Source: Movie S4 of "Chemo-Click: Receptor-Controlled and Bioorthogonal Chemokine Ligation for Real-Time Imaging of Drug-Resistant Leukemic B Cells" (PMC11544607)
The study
The authors attach two chemical partners to human chemokines and test them on live human B-cell lines. hCXCL13-5 is CXCL13 (ligand of the receptor CXCR5) carrying a BODIPY dye quenched by a tetrazine; hCXCL10-BCN is CXCL10 (ligand of CXCR3) carrying BCN, a group that reacts with the tetrazine and restores the dye's fluorescence.

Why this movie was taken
It films live Raji cells, a human B-cell lymphoma line used as the drug-susceptible example, given hCXCL13-5 (440 nM) and hCXCL10-BCN (1 µM). The movie legend says hCXCL13-5 came first; the text says coaddition. Green: the BODIPY of hCXCL13-5. Red: CellMask Deep Red, a membrane marker. Cyan signal is also visible; the text supplied does not explain it. Single merged fluorescence view, 63 frames; the printed clock runs from 0 to 15 min 32.6 s, so about 15 s per frame. Scale bar 10 µm.

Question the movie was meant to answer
Does green fluorescence change in or on Raji cells during exposure to the two chemokine conjugates, and if so where and when?

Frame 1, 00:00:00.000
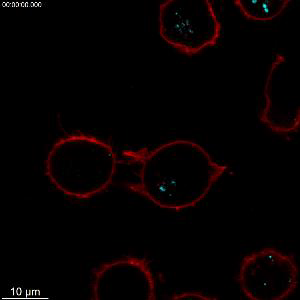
Raji cells are lymphoma B cells, and their chemokine receptors are GPCRs in the plasma membrane. In B cells generally, CXCL13 binding to CXCR5 and CXCL10 binding to CXCR3 trigger Gi signalling, actin remodelling and migration, and often draw ligand and receptor into endosomes. The experiment uses this binding to bring two reactive partners together on or in one cell: BCN on CXCL10 should react with the quenching tetrazine on CXCL13 and unmask BODIPY. Fluorescence therefore reports chemical activation, while unreacted CXCL13 may be bound yet nearly invisible.

At clock zero the cells appear intact and largely unactivated. CellMask traces thin, mostly continuous membranes and has barely entered the cytoplasm, as expected of sealed cells early in labelling. Fine surface projections, and the folds and pointed extension on the central cell, suggest active cortical actin, though one frame cannot show migration. I see no clear BODIPY signal at the membranes or inside.

Several cells already hold clustered internal puncta in the unexplained third channel, suggesting vesicles, possibly endosomes or lysosomes; cells without them may simply be sectioned at another level. These puncta cannot be counted as activated CXCL13. The dark BODIPY channel fits quenched probe, but also little bound ligand, and the addition time is unmarked.

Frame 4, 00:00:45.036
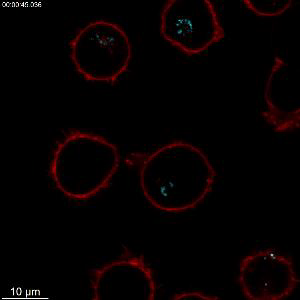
The Raji cells are remodelling their surfaces, but I still see no distinct BODIPY signal at their membranes or inside. The central cell loses one of the two folds facing its neighbour within about 15 s and reshapes the other. Its pointed extension on the far side shortens and is gone by 45 s. The neighbour shifts from round to slightly angular, and the cell at the right edge gains a broad ruffled margin. Cortical actin turnover probably drives these changes. Chemokine signalling could contribute, but the cells had protrusions at the start and none has clearly migrated.

The third-channel puncta rearrange but stay clustered to one side, as vesicles gathered near the nucleus and microtubule-organising centre might. A further cell enters the view, its puncta detected one frame before its membrane, probably because it drifted in between channel exposures. Pale spots at the lower right cell's edge may be puncta overlapping CellMask, so they are not evidence of activation.

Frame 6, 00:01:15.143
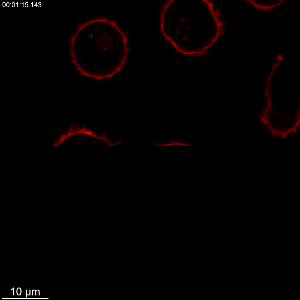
The Raji cells are still remodelling their cortex, with no distinct BODIPY activation. By 1:00 the central cell's fold reaches its neighbour, and CellMask forms a thin bridge between them. This suggests protrusion-mediated contact, though overlapping projections would look the same, and neither fusion nor transfer is shown. The right-edge cell's ruffled margin narrows into a smoother rounded end by 1:15, probably as actin-supported folds retract or leave the optical section.

At 1:15 the scan is cut off, so the missing lower cells have not died, detached or lost their membrane. The paper's companion movie, presumably of the drug-resistant cells, is cut off in the same way at about 1:00-1:15, so a planned stop, most likely to add reagent, is the best reading, although nothing in the frame marks it. In the two fully scanned upper cells, the third-channel puncta nearly vanish within one frame while faint internal CellMask remains. Such abrupt loss in both cells fits an unrecorded channel better than vesicles emptying. One or two faint greenish specks in the upper-left cell are too weak to call activated CXCL13.

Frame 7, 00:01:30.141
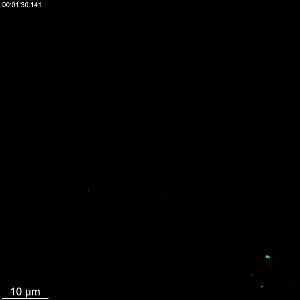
The Raji cells give no readable evidence of a biological change here. CellMask outlines vanish from all the cells within 15 s, including the two that had complete rims one frame earlier. Simultaneous lysis, detachment or membrane shedding would be very unlikely to leave no fragments or displaced cells. A recording stop, continuing the incomplete scan at 1:15, explains this better than a focus jump. The companion movie blanks at almost the same clock time, so one or both chemokines were most likely added around now.

Third-channel signal returns only in the lower part of the field, as expected if recording restarted part-way through the frame. A compact spot and a fainter one lie where the lower right cell was. They may be the vesicle-like puncta seen earlier, but without a membrane outline I cannot say whether they are inside the cell, on its surface or outside it. They do not establish BODIPY unmasking, nor does the otherwise dark field rule it out: chemokine binding, uptake and the tetrazine-BCN reaction cannot be judged in this frame.

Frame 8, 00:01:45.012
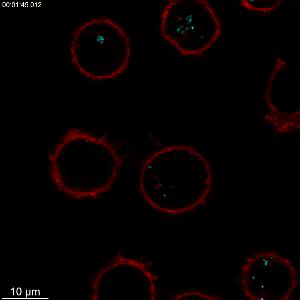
The Raji cells are alive in outline: CellMask again traces continuous membranes on all of them, with the interiors largely unstained. Cells cannot rebuild whole membranes within 15 s, so the dark frame was an interruption, as suspected, not lysis or detachment. The third-channel puncta return with the membranes in several cells, which supports their loss at 1:15 being a recording gap. The two spots left at 1:30 lie close to puncta now inside or at the rim of the lower right cell, so they were probably that cell's vesicles.

Cortical remodelling continues. The central cell is rounder and no longer shows the broad bridge to its neighbour, which carries short spikes, while the right-edge cell has a ruffled base. A focus shift could contribute. Small CellMask patches beside the central cell's puncta suggest some membrane uptake. I still see no distinct BODIPY signal at membranes or inside, so chemical activation is not yet detectable, whether or not chemokine has bound.

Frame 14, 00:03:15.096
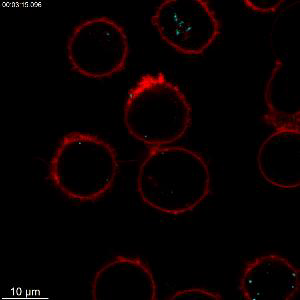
The Raji cells keep reworking their actin-rich surfaces and gain new neighbours, but I still see no distinct BODIPY signal at membranes or inside. The central cell sends a fold toward its left neighbour, longest at 2:30, then draws it back within about 30 s to a small knob. A fine strand remains on the neighbour's side, possibly a filopodium or retraction fibre. The upper-right cell pushes out a small bleb-like bulge by 3:00.

Two suspended cells probably settle in: one beside the right-edge cell from 2:15, and another against the central cell by 3:15, its third-channel puncta appearing one frame before its membrane. The latter's dense, ruffled CellMask cap resembles the microvillus-rich pole of a polarised lymphocyte, but it arrived that way, so it is no evidence of a chemokine response.

The upper-left cell's clustered puncta largely disappear by 3:00 while its membrane stays intact, probably because vesicles left the optical section. Chemical activation remains undetected, with ligand binding unresolved.

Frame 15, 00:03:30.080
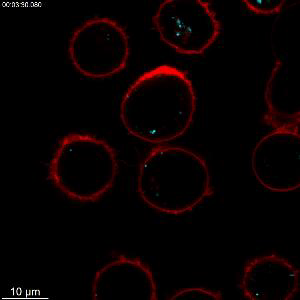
The newly arrived Raji cell is probably still settling and rolling against its neighbours. Its optical section widens from about 14 to 16 µm within 15 s, too fast for growth and as expected if the focal plane now cuts nearer its equator. Its CellMask-rich cap changes from two ruffled peaks into a smooth, dense crescent and lies further round the cell. Rolling could explain this, though actin-driven folding of the cap may contribute.

A compact cluster of third-channel puncta now appears at the opposite pole, probably vesicles brought into the section. In migrating lymphocytes the microtubule-organising centre and its vesicles usually sit toward the uropod, so this arrangement gives no support to the cap being one.

The central cell's knob flattens along its rim and its contact with the newcomer loosens, while a small projection forms on its far side. I still see no distinct BODIPY signal at membranes or inside, so activation remains undetected.

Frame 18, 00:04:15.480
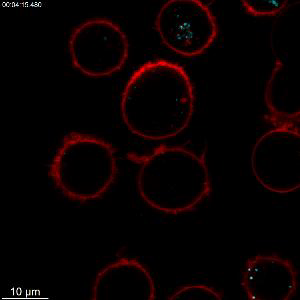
The central Raji cell is again extending its surface toward its left neighbour, while the newcomer's dense membrane cap spreads and thins. The central cell's protrusion starts as a small bud at 3:45 and reaches about 3-4 µm by 4:15, lobed and without clear contact. A thin spike rises from its opposite shoulder. Local actin assembly probably drives both, and regrowth near the earlier fold suggests repeated probing rather than directed migration.

The newcomer's CellMask crescent becomes a longer, ragged rim, and a gap opens between it and the central cell. Unfolding of microvilli or further rolling could explain the cap. A CellMask-positive spot appears inside its flank at 4:15, either internalised membrane or a fold cut by the section. Its opposite-pole puncta fade, return and vanish, as vesicles crossing the focal plane would.

A tiny yellowish speck under the cap at 3:45 does not persist as such, so BODIPY activation remains unestablished.

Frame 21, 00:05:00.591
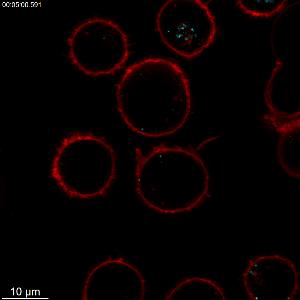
The central Raji cell is sweeping its protrusions across its surroundings rather than holding one contact or migrating. The lobe facing its left neighbour tapers and nearly reaches that cell by 4:30, narrows to a pointed web by 4:45, then lies upright along its own flank by 5:00. From the opposite shoulder, the spike becomes a slender curved process about 5 µm long. Actin assembly and retraction probably reshape both, though flexible projections can also bend passively.

The newcomer's dense CellMask cap keeps thinning, and its internal membrane spot fades, consistent with membrane folds spreading or leaving the section. The lower right-edge cell withdraws roughly 5 µm while its ruffled neighbour stays put, probably by drifting or rolling.

The newcomer and central cell show tiny, changing teal specks, most consistent with mobile third-channel vesicles. A small BODIPY contribution cannot be excluded, but no membrane or accumulating internal signal establishes activation.

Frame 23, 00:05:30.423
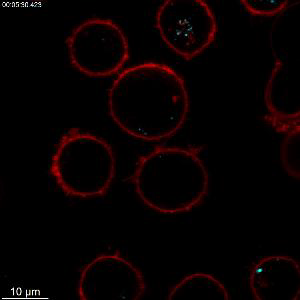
The lower right Raji cell gathers its vesicle-like signal into one compact spot just inside its membrane. The spot is small at 5:15 and larger and brighter by 5:30, as the scattered puncta around it thin out. Vesicles probably cluster or fuse there, or a large one enters the section. Its greener teal tint could include some unmasked BODIPY, but a few of the brightest third-channel puncta in other cells already had a similar tint in the first minute, so it is weak evidence of activation. A cell at the upper edge shows similar bright, greenish puncta at 5:15 that largely fade by 5:30, so focus alone could explain such changes. No cell shows BODIPY along its membrane.

In the upper cell, some clustered puncta turn pale, suggesting overlap with internalised CellMask membrane. The newcomer's internal membrane spot returns and sharpens, so its earlier fading was probably movement through focus.

The central cell folds its upright lobe into a low ruffle, retracts its curved process to a short tuft, and sends a thin spike toward its left neighbour, continuing its probing.

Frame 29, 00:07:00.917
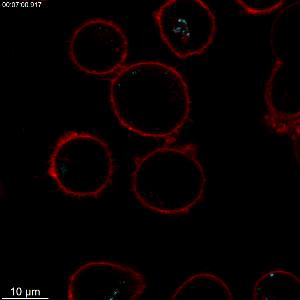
The Raji cells are making new surface contacts, and one is losing its round shape, but activated CXCL13 is not accumulating. The newcomer loses its dense CellMask cap, most abruptly between 6:30 and 6:45. Fine membrane strands then join it to the upper-left cell, and by 7:00 a membrane knob bridges it to the central cell. Its puncta leave one pole as others appear near the former cap, so rolling probably contributes, although cap unfolding or vesicle transport is possible.

The central cell throws out a hooked process toward its left neighbour at 6:00 and withdraws it within 15 s. The lower-left cell flattens and extends a broad bulge to one side from 6:00, suggesting polarisation through cortical actomyosin, though without clear migration.

The lower-right cell's compact spot splits into several by 6:15 and is small and pale by 7:00, weakening it as a sign of sustained BODIPY unmasking. Faint teal puncta in the left neighbour and clearer ones in the lower-left cell remain ambiguous; no membrane shows BODIPY.

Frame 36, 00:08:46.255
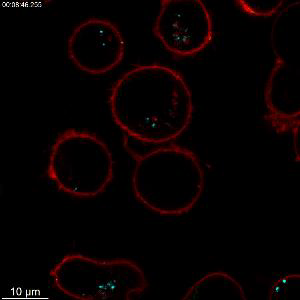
The Raji cells now hold more conspicuous vesicle-like puncta, and the lower-left cell polarises strongly. In the newcomer, puncta shift from the rim near the upper-left cell to the opposite side by 8:00, then gather into an internal cluster beside CellMask-positive spots by 8:31. A string of CellMask also appears along its flank, suggesting endocytosed membrane, although rolling could bring existing vesicles into the section.

The lower-left and lower-right cells hold bright third-channel puncta by 8:46. The lower-right cell's spots, dimmer at 7:00, are strong again near its membrane, but their greenish tint is no stronger than at about 5:45, and the lower-left cell's puncta hardly show it, so endosomal BODIPY unmasking gains little support. More interesting, pale spots appear at the rims of the upper and upper-left cells and at the lower-left cell's narrow pole by 8:46. They mix CellMask with both other channels, so they are only candidates for activated CXCL13 at the surface.

The lower-left cell elongates, then becomes waisted and indented between 8:31 and 8:46, probably through actomyosin contraction. The newcomer separates from the upper-left cell by 8:00; its knob contact with the central cell also goes, and a thin membrane tether spans that gap from 8:31.

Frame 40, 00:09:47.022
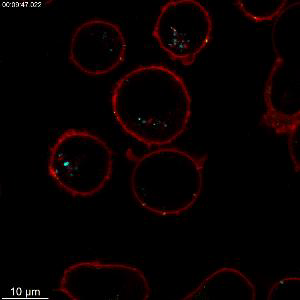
BODIPY unmasking is becoming more credible in the Raji cells, and its best evidence is at the membrane. The upper cell's rim spot, pale at first, gains BODIPY over the last 30 s and stands out from CellMask by 9:47 with little third-channel signal. Fine rim spots also hold through several frames on the lower side of the central cell and on the upper-left cell, but these are still pale and mixed. Clustered receptor-ligand complexes or early endosomes just under the membrane could make such spots. There is still no continuous rim.

The left neighbour gains a vesicle cluster beneath its thick rim by 9:01. Its sudden appearance suggests movement into focus. One vesicle persists and brightens, but its greenish tint is strongest at 9:16 and does not grow, so vesicle fusion or focus explains it better than a continuing tetrazine-BCN reaction. The lower-left and lower-right cells' bright puncta largely fade by 9:01, probably leaving focus, and the newcomer's internal CellMask string disappears too.

The central cell's tether frees its far end and shortens into a knob-tipped process, while a spike grows from its opposite shoulder by 9:31. The lower-left cell's waist smooths, suggesting its cortical contraction relaxed.

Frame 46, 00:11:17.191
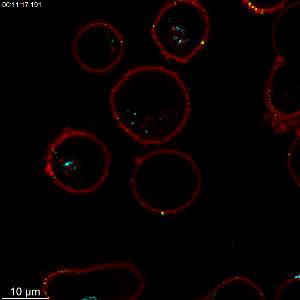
The Raji cells now carry clear BODIPY spots at their membranes, the strongest sign so far that CXCL13 is being unmasked at the cell surface. The upper cell's rim spot brightens sharply between 9:47 and 10:17, and a cell at the upper edge already has bright spots at 10:17, which lengthen into a string by 11:02. The central cell's lower rim spot stays in place for 90 s and strengthens, mostly in the last 30 s. Finer spots dot the lower-left cell's pole and the right-edge cell. BODIPY overlaps CellMask here with little third-channel signal, so these spots are less ambiguous than the internal puncta. Clustered receptor-ligand complexes or endocytic pits could concentrate the tetrazine-BCN reaction. CXCL13 can also bind cell-surface heparan sulfate without CXCR5 in other cells [PMC5666081], and adherent chemokine aggregates could look similar. No spot is seen entering a cell.

The left neighbour's vesicle cluster persists but shows no steady gain, so it adds little evidence for endosomal activation. The central cell retracts its shoulder spike after 10:02 and its knobbed process by 11:02, while the lower-left cell shifts sideways and extends, without proven crawling.

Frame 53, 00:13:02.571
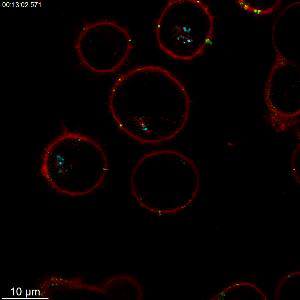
BODIPY unmasking now appears on more of the Raji surface, still mostly in discrete spots. Several cells brighten together at 12:17 and most dim again by 12:47, more like a small focus change than a burst of reaction, but the gain since 11:17 remains. The upper cell's persistent spot enlarges by 13:02 and shifts from mixed BODIPY-CellMask signal toward BODIPY alone as it extends outside the membrane. The upper-edge cell's spots become greener clumps, the newcomer keeps a rim spot from 12:02, and fine BODIPY points gather along the right-edge cell's thick rim. Continued tetrazine-BCN reaction at clustered chemokine could explain this, as could growing adherent aggregates.

The left neighbour shows a BODIPY-bearing spike across its rim from 12:47, and the central cell's spot becomes a narrow radial streak before dimming at 13:02. Both suggest activated ligand on microvilli or fine filopodia, which makes my earlier idea of endosomes just under the membrane less likely for these spots. None visibly enters a cell.

Bright internal puncta remain mainly third-channel signal. A very faint BODIPY-tinted haze inside the right-edge cell from 12:17 is near the detection limit. The lower-left cell becomes two-lobed and fainter as it withdraws, probably by contracting or blebbing while leaving focus; death is not shown.

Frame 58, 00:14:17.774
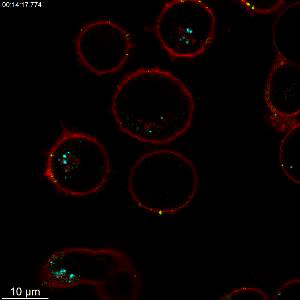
Activated CXCL13 on the Raji surface appears and disappears spot by spot rather than building everywhere. Surface BODIPY is lowest at about 13:32, when spots on several cells dim together, so focus probably contributes. The central cell's spot, dim at 13:02, brightens most between 13:32 and 13:47, then persists as a compact BODIPY-rich point. Continued tetrazine-BCN reaction or ligand clustering could do this, though its streak may simply have come into focus. The upper cell's protruding spot fades at 13:17 and is gone by 13:32, but shows faintly at the same site at 14:02, which favours movement through focus over shedding or uptake. The newcomer loses its long-lived rim spot by 14:02. No spot is seen entering a cell. The left neighbour's BODIPY spike is gone by 13:17, and spots multiply at its thick rim from 13:47.

The lower-left cell shifts about 6 µm back into view, intact and elongated, with bright teal vesicles at one pole and broad lobes at the other. This weighs against death; polarised crawling is plausible, but its largely sideways shift could be drift. The newcomer's vesicles scatter. Internal BODIPY remains unresolved from the third channel.

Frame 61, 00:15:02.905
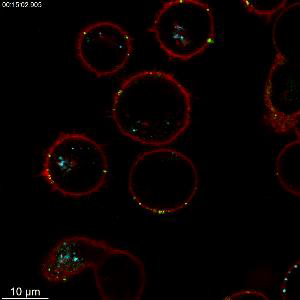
The Raji cells gain more surface BODIPY, mostly as discrete points. Several cells brighten together at 14:47-15:02, so better focus may add to any real spread of CXCL13 unmasking. The central cell's lone spot broadens into a short row from 14:47, with further spots along the same half of its rim. The left neighbour acquires a spot facing the central cell, faint at 14:32 and clear 15 s later, while its thick-rim spots sharpen. The upper cell again carries a BODIPY-rich clump just outside its membrane by 14:47, at the site of its earlier spot, so it probably returned to focus. On the right-edge cell the points merge into a mottled, almost continuous band along its obliquely cut rim, and a faint BODIPY-tinted haze inside is strongest at 15:02, though too weak to assign to a compartment. The lower-right cell's pale rim spots include third-channel signal, so they are weaker evidence.

The lower-left cell bends into a vesicle-packed lobe joined to a rounder, nearly vesicle-free one. This resembles a lymphocyte with a uropod and a nucleus-bearing body, though two touching cells remain possible. Fine BODIPY-like specks appear within the vesicle-rich lobe; they could be endosomal ligand or obliquely cut surface. No uptake is seen.

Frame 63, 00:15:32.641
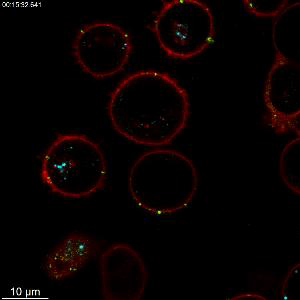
The Raji cells end the movie with BODIPY unmasked at their surfaces, mainly at discrete sites; only the right-edge cell's obliquely cut rim keeps a mottled band, and no cell has a complete ring. The central cell's short row of spots resolves into one bright point by 15:17, while its flanking spots stay. Clustering of receptor-ligand complexes could do this, though spots leaving focus would look similar. The left neighbour's spot facing the central cell becomes V-shaped, then a short radial streak, as ligand on a moving microvillus might. The upper cell's clump persists outside its membrane but looks more diffuse, and the newcomer's left-side spot is lost.

The lower-left pair's connecting neck blurs and disappears, leaving the rounder body with a closed outline. My uropod reading is therefore weaker: two touching cells, or a neck out of focus, fit as well. CellMask now spreads across the vesicle-rich body, as in a grazing section, so its BODIPY specks over CellMask are more likely on the surface than in endosomes.

The right-edge cell's internal haze fades again. Internal activation, uptake and cell death remain undemonstrated within these 15 minutes.

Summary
Raji cells carry GPCRs for chemokines, and the design uses ligand binding to bring BCN on CXCL10 close to the tetrazine quenching BODIPY on CXCL13, so BODIPY reports the completed reaction. From 0:00 the cells have sealed CellMask-lined membranes, active folds and spikes, and internal vesicle-like puncta in the unexplained third channel, but no distinct BODIPY. The gap at 1:15–1:30 is an interruption, since whole membranes return at 1:45; the companion movie S3, presumably of the drug-resistant cells, has a similar gap at 1:00–1:30, so it probably marks reagent addition. Through about 8:00 the cells probe one another, probably by cortical actin turnover, while newcomers settle or roll in. Brighter internal puncta at 5:30 and 8:46 have a greenish tint much like that of bright puncta earlier, so they do not show activation. BODIPY spots become credible at a membrane by 9:47, are clear by 10:17, and reach more cells and sites by 15:32, with joint rises at 12:17 and 14:47–15:02 and a dip at 13:32 that partly reflect focus. Receptor clusters could concentrate the reaction there, though heparan sulfate binding or adherent aggregates could look similar. Cells leave and enter focus, but no lysis is shown.

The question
Partly answered. BODIPY does increase on Raji cells: it is not distinct at 0:00, 1:45 or 5:30, becomes credible at cell rims by 9:47, is clear at 10:17, and is stronger and more widespread by 15:02–15:32. It appears mainly as discrete surface points, best seen on the upper, upper-edge, central and left cells, with a mottled band along the right-edge cell's rim and no complete ring. If reagent went in during the gap, the delay is about 8–9 min. Inside, only a very faint BODIPY-tinted haze in the right-edge cell (strongest at 15:02) and specks in the lower-left cell's vesicle-rich lobe hint at activation; bright puncta carry third-channel signal from the start, and no surface spot is seen entering a cell. In S3, by contrast, rim spots are plain by about 4:45, a broad internal BODIPY haze follows by about 5:15, and the final signal is far larger, so the Raji response is late, weak and mostly at the surface, if display settings match. Without receptor-blocked or single-conjugate cells, the movie cannot prove receptor dependence or the tetrazine–BCN reaction.

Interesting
1. BODIPY stays mainly punctate, and some spots become radial streaks or protrude outside the membrane (12:47–15:32). CXCL13 may be activated on receptor clusters or microvilli, or the chemokines may aggregate or share heparan sulfate; CXCL13 binds cell-surface heparan sulfate without CXCR5 in other cells [PMC5666081]. I am confident of the pattern, not the cause. Image labelled receptors at super-resolution, with receptor blocking, heparinase and a cell-free aggregation control.

2. The central cell repeatedly extends folds and spikes early, yet is nearly smooth by 11:17 and 15:32, as its BODIPY spots grow. Chemokine signalling may quiet its cortex, but lost contacts, light exposure or focus could too. Confidence is low, from one cell. Compare z-stacks of F-actin-labelled cells with and without chemokine or Gi inhibition.

3. Third-channel vesicles precede detectable BODIPY, here and in S3, and some later lie beside internal CellMask. They may be endosomes or lysosomes, perhaps autofluorescent or holding another dye. I am moderately sure they are vesicles and unsure of their type. Use unstained controls, spectral imaging and Rab5 or LAMP1 markers.

